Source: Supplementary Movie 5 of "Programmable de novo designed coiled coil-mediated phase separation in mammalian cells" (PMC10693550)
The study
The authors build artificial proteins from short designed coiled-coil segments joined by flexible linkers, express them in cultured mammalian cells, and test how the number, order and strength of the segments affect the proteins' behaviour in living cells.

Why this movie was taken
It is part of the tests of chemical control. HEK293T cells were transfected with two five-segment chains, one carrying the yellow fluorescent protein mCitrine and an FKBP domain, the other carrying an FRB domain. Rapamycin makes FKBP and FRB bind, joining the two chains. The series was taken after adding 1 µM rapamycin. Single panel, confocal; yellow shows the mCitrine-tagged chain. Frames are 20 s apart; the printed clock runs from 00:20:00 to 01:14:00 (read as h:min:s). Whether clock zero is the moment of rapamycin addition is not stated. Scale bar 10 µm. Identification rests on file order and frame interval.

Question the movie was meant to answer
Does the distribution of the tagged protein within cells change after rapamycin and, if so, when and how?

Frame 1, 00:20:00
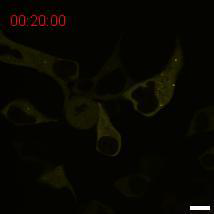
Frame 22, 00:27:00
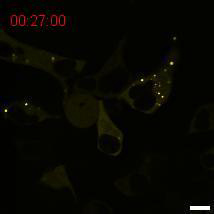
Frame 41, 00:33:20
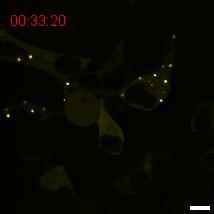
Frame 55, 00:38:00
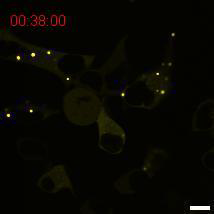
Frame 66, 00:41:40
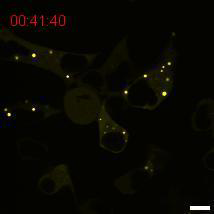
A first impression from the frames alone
Only clearly rounded cell, probably mitotic, keeps its mCitrine chain dispersed while neighbours assemble. Seen: this cell has no ordinary nuclear void. Its small dark centre looks bar-like in the first half and C- or ring-shaped from about frame 107, and its body shows no bright puncta. Inference: the dark structure is condensed chromosomes seen edge-on, then more face-on. Known: mitotic kinases dissolve some natural condensates. A designed coiled-coil system was not built to sense the cell cycle, so such an effect would be unexpected. Missing FRB chain is a simpler explanation, and the lower-left cell also stays diffuse with an interphase-like nucleus.

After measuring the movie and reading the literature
Dividing-looking cell never forms protein droplets after drug
One round cell, probably in the middle of division, kept its artificial protein spread out for the whole movie while 5 of 10 measured cells gathered theirs into droplets, but 4 non-dividing cells made none either, so one cell cannot show that division is the reason.

The tests that could show a mitotic cause cannot be run: there is no DNA dye, the FRB chain carries no tag, there is one such cell, and it never enters or leaves the state. The one available comparison, with cells of similar brightness, does not support a mitotic cause.

What is seen is sound. Interphase cells here show a bright cytoplasm around a large dark nucleus. One round cell instead has protein throughout its body and only a small dark bar, which becomes an arc and then a broken ring between roughly frames 110 and 160. That is how condensed chromosomes look as shadows after the nuclear envelope has gone. Mitosis is inferred, strongly. The cell does not divide, and Figure 6d shows it already round at t0, about 74 minutes in all if the clock starts at rapamycin.

It forms no detected droplets. A spot filter that finds about two to ten per frame in responding neighbours finds none in its interior; inserted spots of 20 grey levels are recovered 97 times in 100, those of 10 only 25. The outer rim was checked only by eye, and one dot on its border has no proven owner.

Staying diffuse is common here. Of ten cells measured, five assembled and five did not; four of those five look interphase. One diffuse mitotic cell is therefore what a coin toss would give.

The likeliest reason is too little joined chain. Both cells that began much brighter (28 and 31 grey) assembled, none of three at 8-9 did, and three assemblers ended with 17-18 grey between droplets, close to the round cell's 18. A lower-left interphase cell at 18 also made none. Against this, two of the four cells starting at 17-19 did assemble, the left cell ended near 10, the bottom-right cell assembled from a blurred 6, and the elongated cell's residual is slightly below the round cell's level. Visible brightness therefore does not set one threshold. The unseen FRB chain may explain the scatter; the related split design fails when one half is missing. This cause is inferred, not tested.

Mitosis could still contribute by spreading nuclear-excluded chains through more volume, or by kinase action as for natural SC35 speckles. Neither is excluded or favoured. No rounded cell was seen in the other four movies.

The paper pictures this cell in Figure 6d; keyword searches of text, supplement and reviews found no comment. What remains is a cheap experiment: tag FRB, stain DNA, and follow cells with droplets into division.

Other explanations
Exclusive alternatives to the 65% above. (a) Passive mitotic dilution deciding the outcome, about 12%. For: chains are excluded from interphase nuclei and fill the whole round cell, so they occupy more volume. Against: the cell is no dimmer than the interphase non-assembler or the residual level in assemblers; it was already round at t0, so no before/after exists. (b) Active mitotic block, by kinases or altered cytoplasm, about 5%. For: cell looks mitotic and stays diffuse. Against: n = 1, equal-brightness interphase cell also diffuse, no evidence of any kinase effect. (c) Droplets missed or late, about 18%: too dim or small, in the unmeasured rim or outside the optical plane, or forming after the movie. For: one plane; the teardrop cell only began at about 40 min. Against: neighbours' droplets move in and out of focus, yet none was detected crossing this cell's interior in 54 min. Separate question, whether it is mitotic at all: about 7% that it is a rounded detached or dying cell with a vacuole; steady signal, smooth outline and the bar-to-ring shape speak against this, but there is no DNA dye.

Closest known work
PMC10693550 (source; passages and figures opened): same cell pictured in Fig. 6d, not discussed in the passages read. Nearest other paper opened: PMC8097338 (passages), which states that the kinase DYRK3 promotes disassembly of SC35 speckles on entry to mitosis, citing Rai et al. 2018 (not opened). Same: a condensate-forming protein dispersed in mitosis. Different: natural, kinase-regulated bodies, not designed coiled coils. What would be left as new is only an untested possibility that a designed coiled-coil system behaves likewise. PMC8289413 (listing only): two-component condensates have a threshold in the product of free concentrations, which fits one visible chain failing to predict assembly. PMC8349556 (listing only): coiled-coil-rich pericentrin condenses in late G2/early mitosis, a counterexample to mitosis being generally hostile to such assembly. Searches (24-26, 31-33, 35-37) found no test of designed coiled-coil condensates in mitotic cells; they match titles and abstracts only.

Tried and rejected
Automatic outline tracking gave contaminated areas and maxima (for example a maximum of 2.29 times the median at frame 37) because bright neighbours entered the disc; replaced by a fixed inner disc with injected-spot calibration, at the cost of leaving the rim unmeasured. Circle-fit growth from about 19 to 22 um is not claimed as swelling, because the fit and the late dark-body sizes are contaminated. Bleaching rejected: signal flat. Focus changes exist (lower-left nucleus appears only after about frame 50), but the round cell's section persists. Background rises around frames 121-139 and was subtracted. A single mCitrine threshold for all cells was tried and fails for the left and bottom-right cells.

